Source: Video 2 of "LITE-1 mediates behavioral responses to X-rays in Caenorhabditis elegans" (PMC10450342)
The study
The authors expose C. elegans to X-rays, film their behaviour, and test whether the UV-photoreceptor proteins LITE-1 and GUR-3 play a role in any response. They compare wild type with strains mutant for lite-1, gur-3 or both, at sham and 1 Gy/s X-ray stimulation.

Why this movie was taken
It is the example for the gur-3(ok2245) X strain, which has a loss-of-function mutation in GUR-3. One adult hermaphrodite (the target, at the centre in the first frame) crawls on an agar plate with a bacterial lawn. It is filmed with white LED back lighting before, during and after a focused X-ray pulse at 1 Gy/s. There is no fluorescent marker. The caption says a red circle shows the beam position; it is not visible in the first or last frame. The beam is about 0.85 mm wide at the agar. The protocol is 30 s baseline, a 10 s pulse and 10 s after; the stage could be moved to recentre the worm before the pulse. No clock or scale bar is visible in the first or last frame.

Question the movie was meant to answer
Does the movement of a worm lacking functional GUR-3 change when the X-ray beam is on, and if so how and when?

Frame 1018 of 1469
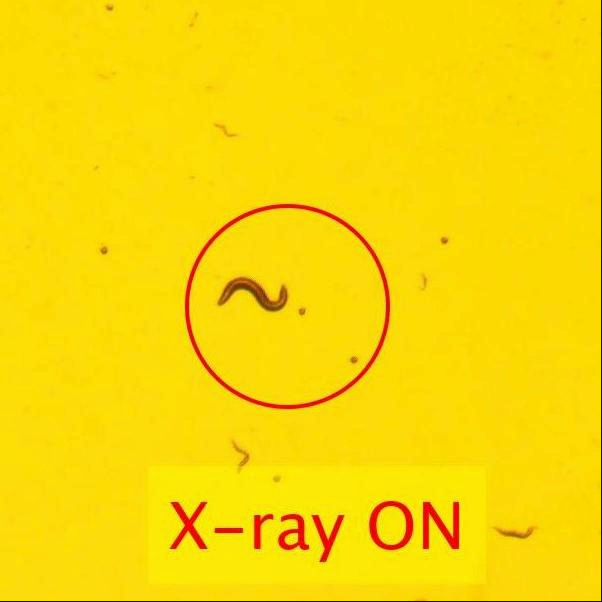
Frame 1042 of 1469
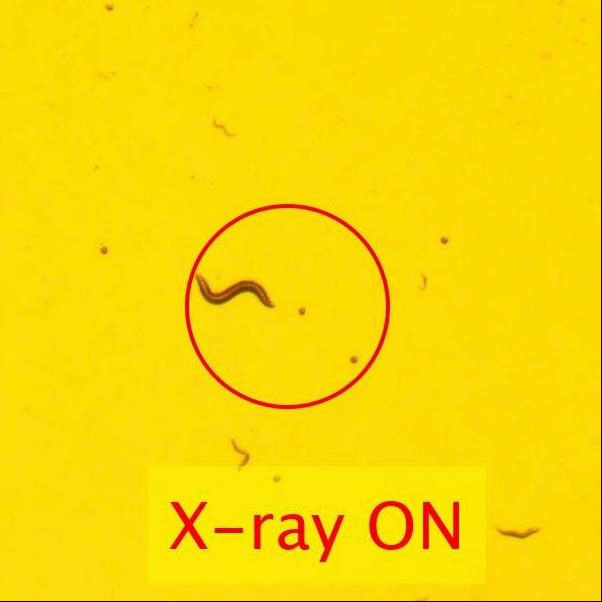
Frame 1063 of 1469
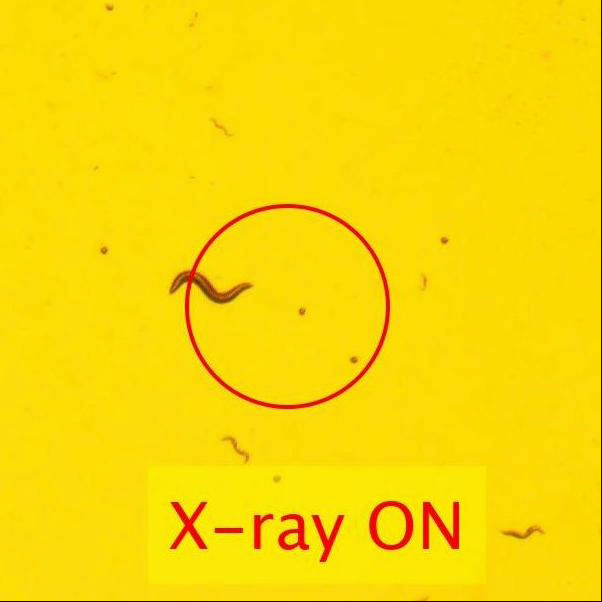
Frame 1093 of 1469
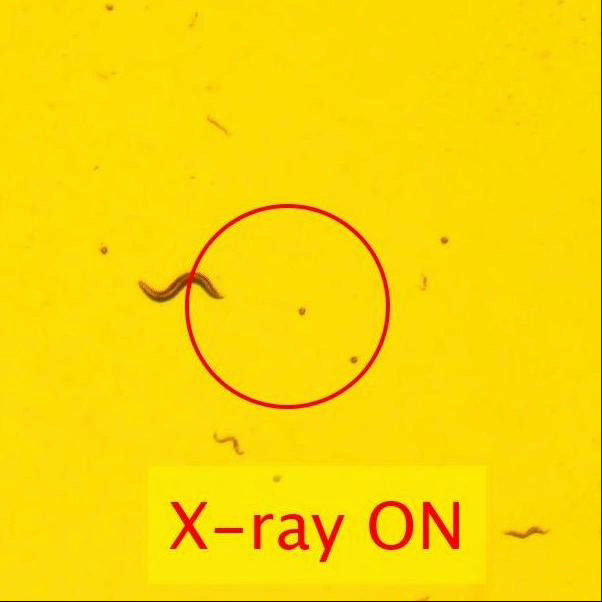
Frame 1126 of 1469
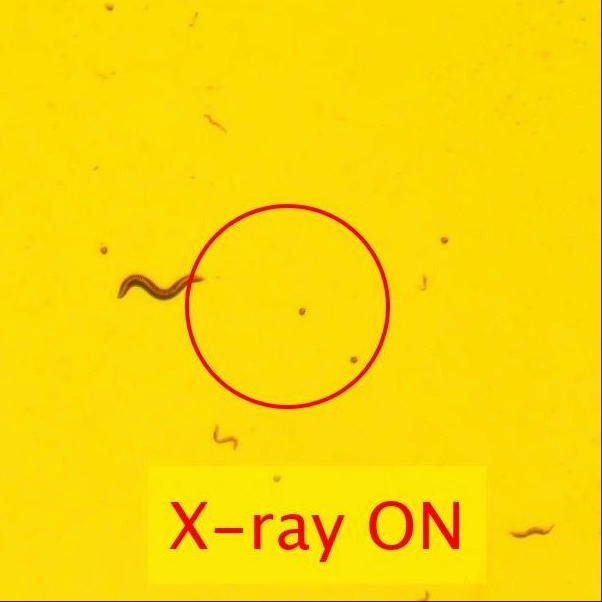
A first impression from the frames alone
The run is fastest when the head has probably left the true 0.85 mm beam but the hindbody has not, and slows after the tail leaves it. Seen: the head moves well away from the ring centre by about frame 1009. The tail is still near the centre at 1041 and moves away by about 1063-1073. Pace peaks around 1042-1063 and then falls step by step (1093, 1126, 1174), starting while the worm still overlaps the drawn ring. Inference: if the adult is about 1 mm long, the real beam has less than half the ring's width. Forward drive then peaked while mainly the rear body was exposed, and it decayed within about 1-3 s of the tail leaving, so the ring exit is not the relevant boundary. Established: light or touch on the tail favours forward acceleration, and LITE-1 in AVG, whose process runs along the ventral cord, supports light escape. A posterior or whole-cord X-ray sensor that works without GUR-3 would fit, as would ordinary momentum of a spontaneous run.

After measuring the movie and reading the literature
Escape speed peaks around beam exit
In one worm lacking GUR-3, an escape run out of an X-ray spot was fastest around the moment its tail left the likely true beam, but it was already running at about two thirds of that speed while its head and middle were exposed, so the film does not show that the tail drives the run.

The first reader proposed that this gur-3 mutant runs fastest when its head, but not its hindbody, has left the true X-ray beam, and slows once the tail is out. The tests that could establish this (sham, head-only against tail-only exposure, a calibrated beam, neuron-specific rescue) cannot be run from these movies. There is one gur-3 worm and one comparable wild-type worm.

The pixel observation holds in this worm. After a brief reversal it turns and runs forward from about frame 961, peaks at 0.39 body lengths per second at 1057-1060 against its own baseline 99th percentile of 0.10, and stops by about 1192. Independent speed measures peak at 1051-1066. With a 0.85 mm beam and an adult near 1 mm, the head leaves at about 979-988 and the tail at 1060-1072.

The ring inference is well supported. In Figure 3F the worm is slightly longer than the beam circle; in 4 of 4 crawling videos it is only 0.48-0.60 of the ring. Adult length is assumed. Behaviour does not settle it: exposure fits with the drawn ring do about as well, and the wild-type worm slows about when its tail leaves the ring.

The posterior-drive reading is not supported. When the run began, the tail quarter was mostly outside the small beam and the head quarter inside; two thirds of peak speed came with head and midbody exposed. With the tail fully exposed and head out (1006-1030), midline speed barely changed, although centroid speed rose. In wild-type Video 1 the tail was exposed from onset, yet the worm stayed slow for about 5 s, and most measures peak at or after small-beam exit. Thus the narrow pattern is not clearly repeated (0 of 1); a peak within about 1 s of exit is (2 of 2), but speed itself sets exit time. Models of head, midbody, tail or whole-body exposure fit about equally poorly.

Neither worm without LITE-1 ran (0 of 2), although spontaneous speeds near 0.2 occur in Video 3's baseline. The simplest account, inferred rather than shown, is a LITE-1-dependent drive that builds and decays over seconds.

The paper already reports velocity rising over 5 s and a response that 'dwindled as the nematode escaped the beam', and Figure 4B plots it for this strain. Posterior light giving forward escape, and AVG as main LITE-1 site, are published for light. What remains new is small: body-part timing in two runs, and a warning that the video rings probably overstate the beam.

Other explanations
1. Posterior sensor drives the peak (about 10%). For: the last rise, 0.30 to 0.39 at 1030-1057, occurs with the head quarter out; posterior light gives forward escape in print. Against: two thirds of peak before the tail was well exposed; 0 of 1 wild-type runs clearly peaks with the rear exposed, and that worm was slow for 5 s with its tail exposed; tail quarter fits worst, though fits are poor for all.
2. Whole-cord (AVG-like) LITE-1 sensor: a form of the best explanation, compatible, untested.
3. Spontaneous run with momentum (about 5-10%). For: no sham movie; baseline 99th percentiles reach 0.16 in Video 1 and 0.20 in Video 3, not far below the first 0.25 plateau. Against: this worm's own baseline 99th percentile is 0.10; pulse peaks are 0.13 and 0.10 in Videos 3-4; Figure 4E sham values for gur-3 are near zero.
4. The ring is the true beam (about 15%). For: in Video 1 speed stays high until about the ring exit (tail last inside 1114) and falls after 1123; ring-scale fits are about as good. In this movie a faster fall after ring exit shows in one speed measure but not in centroid speed, so it does not count either way. Against: Figure 3 and the stated 0.85 mm.
5. Fixed time course after onset. Against: peaks at 5.0 s and about 8-8.6 s; correlation -0.29 aligned to onset, +0.54 to exit. But n=2, and speed itself sets exit time, so this is circular.
6. Ring-crossing artefact: rejected.

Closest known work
Nearest: PMC10450342 (source, opened) reports and plots rise, peak and decay on beam escape. Left as new: only the alignment of speed with body part in 1 gur-3 and 1 wild-type run, and the ring-size mismatch.
PMC12135013 (opened at passages): LITE-1 escape is forward or reverse for posterior or anterior light (citing Edwards 2008); AVG is the main site, with signal along its process; minor PVT, ASK and touch neuron roles. Same idea as the proposed sensor; blue light, not X-rays.
PMC3703451 (opened at passages): local heat, head=reverse, tail=forward, midbody=mixed; other modality.
PMC7755287 (opened at passages): scores reversal to UV focused on the head.
PMC8827482 and PMC9521893 (abstracts only): head/tail optogenetic targeting; LITE-1-linked H2O2 sensing in tail PHA neurons.

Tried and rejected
Ring-occlusion artefact (front, rear and centroid peaks agree within 15 frames). Repeated or spliced frames: one zero difference, the first frame; largest jumps at label on and off. First tracker lost the worm at the ring; the next run gave no output; replaced. Body-part models did not discriminate. A two-phase slowdown with a break at ring exit, claimed in my first draft, is not robust: it shows in lag-4 midline speed but not in centroid speed; withdrawn. Egg-like specks as a ruler: half-depth about 7 x 6 px, too blurred and uncertain to calibrate. Head and tail were not independently verified in Videos 3-4 (set by net motion during the pulse), so only speed sizes are used there.

